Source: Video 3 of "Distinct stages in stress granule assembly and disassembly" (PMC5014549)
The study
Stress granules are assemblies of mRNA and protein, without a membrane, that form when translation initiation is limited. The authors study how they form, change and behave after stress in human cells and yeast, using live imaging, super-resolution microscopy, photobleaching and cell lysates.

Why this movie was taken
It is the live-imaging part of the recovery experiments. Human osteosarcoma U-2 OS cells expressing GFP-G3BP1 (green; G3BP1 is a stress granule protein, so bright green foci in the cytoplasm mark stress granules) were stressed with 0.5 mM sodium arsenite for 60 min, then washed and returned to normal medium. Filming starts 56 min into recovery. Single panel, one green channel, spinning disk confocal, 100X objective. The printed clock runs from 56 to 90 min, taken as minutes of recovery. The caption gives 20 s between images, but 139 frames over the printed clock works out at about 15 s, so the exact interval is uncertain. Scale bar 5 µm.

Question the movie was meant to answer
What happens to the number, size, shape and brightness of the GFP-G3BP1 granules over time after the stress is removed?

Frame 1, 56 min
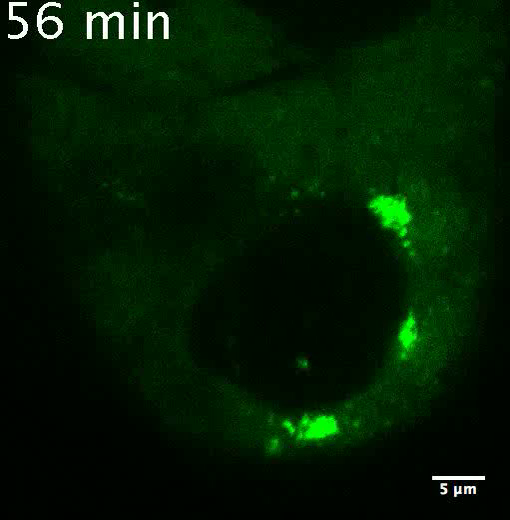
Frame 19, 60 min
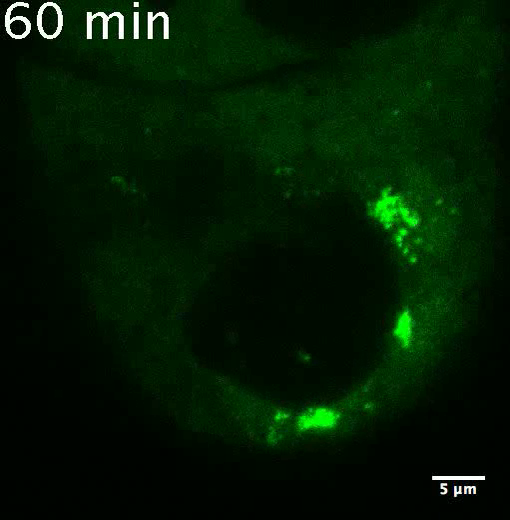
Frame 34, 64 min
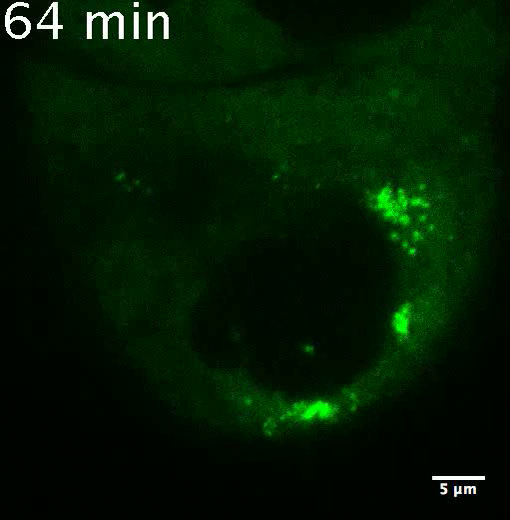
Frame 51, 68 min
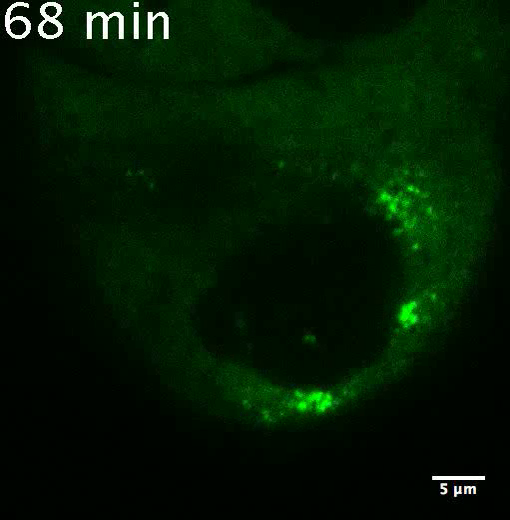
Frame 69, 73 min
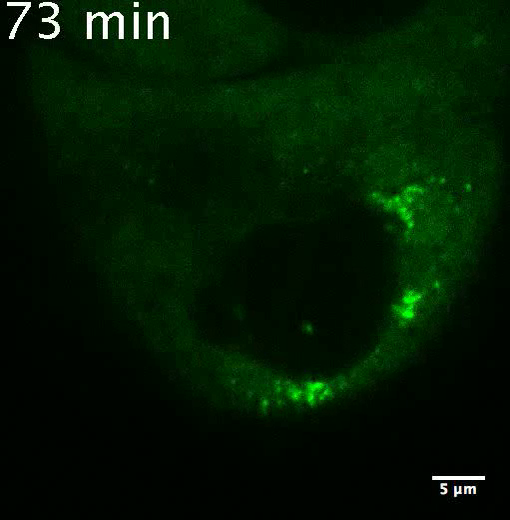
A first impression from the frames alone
One granule splits while keeping its condensed G3BP1; another shrinks while whole. Seen: between 56 and 64 min the upper assembly becomes many compact, still bright foci while keeping about four fifths of its condensed signal (earlier measurement). The lower one loses about a third before it visibly splits. Known: a review (PMC3132543) describes stress granules dissolving rather than breaking into smaller foci. Inference: dense substructures joined by weaker material could let one granule fall apart before its parts dissolve, and local RNA content, packing or pulling could decide which route each granule takes. Display saturation hides early losses, and one optical plane cannot exclude tilt of the lower assembly.

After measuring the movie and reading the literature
One granule fragments early; its neighbour shrinks first
In one recovering cell, one of three large stress granules broke into many small spots before much of its measured signal was lost, one of three lost about a fifth to a third while still compact, and one did both at about the same time; the breaking-up itself is already in the source paper.

After arsenite is washed away, stress granules must give back the RNA and protein they hold. The reader claimed that two large granules in one cell do this differently: one breaks up while keeping its G3BP1, another loses G3BP1 while whole. I followed three assemblies in one cell, the only recovery movie.

The contrast is seen, narrowly. The upper assembly doubles its number of intensity maxima by frame 10, while its signal stays above 0.9 of the start until frame 28. It is still 0.84 at frames 32-36. The lower falls below 0.8 from frame 21 and shows three or more maxima in its main body only from frame 30. The middle one loses a fifth and doubles its maxima at nearly the same time, frames 43 and 48. So it is break-up first in 1 of 3, loss first in 1 of 3, and both together in 1 of 3. That looks like a range more than two classes.

Several measurements go against the wording. The gap is 0.18 at threshold 100 but 0.08 at 140, so the brightest material was not kept nearly as well. By frames 49-53 the upper is lower than the lower one. The lower was not strictly whole, with side foci from frame 1 and 25% saturated pixels, and raising the gain on the upper hides foci. New spots in the upper, away from the previous mask, sum to about 11% of its signal, counting repeats.

Clipping alone does not explain it. Simulations with the observed saturation put the upper nearest to keeping 0.9-1.0 of its signal and the lower 0.6-0.7. Tilt stays open: the lower's sharpness dips as its loss appears, then recovers without the signal returning. A z-stack was not taken.

The source paper already reports the main event. It says larger granules break into smaller foci that then clear, shows this upper assembly fracturing in Figure 11B, and explains it by a weak shell joining cores. Figure 11A shows the upper lobed by 45-55 min, so it was probably ahead. The cited review does say granules dissolve rather than break, but this paper answers it. What I did not find in print is the comparison between granules.

My reading is one route with staggered timing (about 65%). That local RNA, packing or pulling decides the timing is untested. Unsaturated volumes of many granules would decide.

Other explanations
(1) Tilt or focus of the lower (about 12%). For: the nuclear spot shifts about 57 px (roughly 5 µm by the scale bar, inferred), the nucleus changes shape, and lower sharpness dips from 0.129 to 0.114 at frames 17-21 as its loss appears. Against: sharpness is 0.128 at frames 49-53 while signal stays at 0.56-0.58. Not excluded in one plane. (2) Saturation and threshold (changes the size of the gap strongly; about 5% as its sole cause). For: gap 0.31 when clipped at 140 and 0.18 at full range, and 0.08 for pixels above 140; 1.2x gain cuts visible maxima in the upper from 8.4 to 6.0, with blur to 4.2. Against: simulations. (3) Foci entering the upper region from other planes (about 6%). Tested: components more than 6 px from the previous frame's mask are each at most 1.3% of the signal, and those listed for frames 2-34 sum to about 11%, counting repeats and threshold flicker. This goes partly against my reading: the sum is not small beside an 18-point gap, and entry above or below the existing body is invisible. Against: beads and arms open out of the same body, and single arrivals are too faint to make the whole change. (4) Bleaching: rejected; distant cytoplasm 45.9 to 44.5 by frames 32-36. (5) Two separate routes (10-15%): 1 of 3 against 1 of 3, with the middle in between, speaks for a range rather than two classes.

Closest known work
Nearest opened: PMC5014549 (source): same movie, same upper granule, same break-then-clear order and core-and-shell explanation. What is left as new is only the granule-to-granule comparison of retained signal against break-up. PMC3132543 (opened passages): review saying disassembly is dissolution rather than breaking into smaller distinct foci; the source paper already counters it. PMC3216988 (opened passages): arsenite granules in HeLa are fewer at 1 h and dispersed by 2 h; fixed cells, no comparison of granules within a cell in those passages. PMC6688984 and PMC9450892 (opened with word searches; nothing relevant on break-up came back). PMC11347133 (abstract only): single mRNAs inside granules. Ten searches gave no paper comparing routes between granules of one cell; they cover only titles and abstracts of open papers.

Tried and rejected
First regions cut off the assemblies; discarded and redrawn. Automatic split and merge counts in Video 1 were dominated by similar numbers of both, probably threshold flicker, so they are not a control. The first simulation used guessed spreads, and its printout was cut short; it was repeated with several spreads bracketing the measured ratio (also cut at the end, so observed values come). Bleaching rejected. Haze near the lower rose from 47.4 to 51.2 and near the upper from 55.4 to 56.6: ambiguous, not evidence of release.

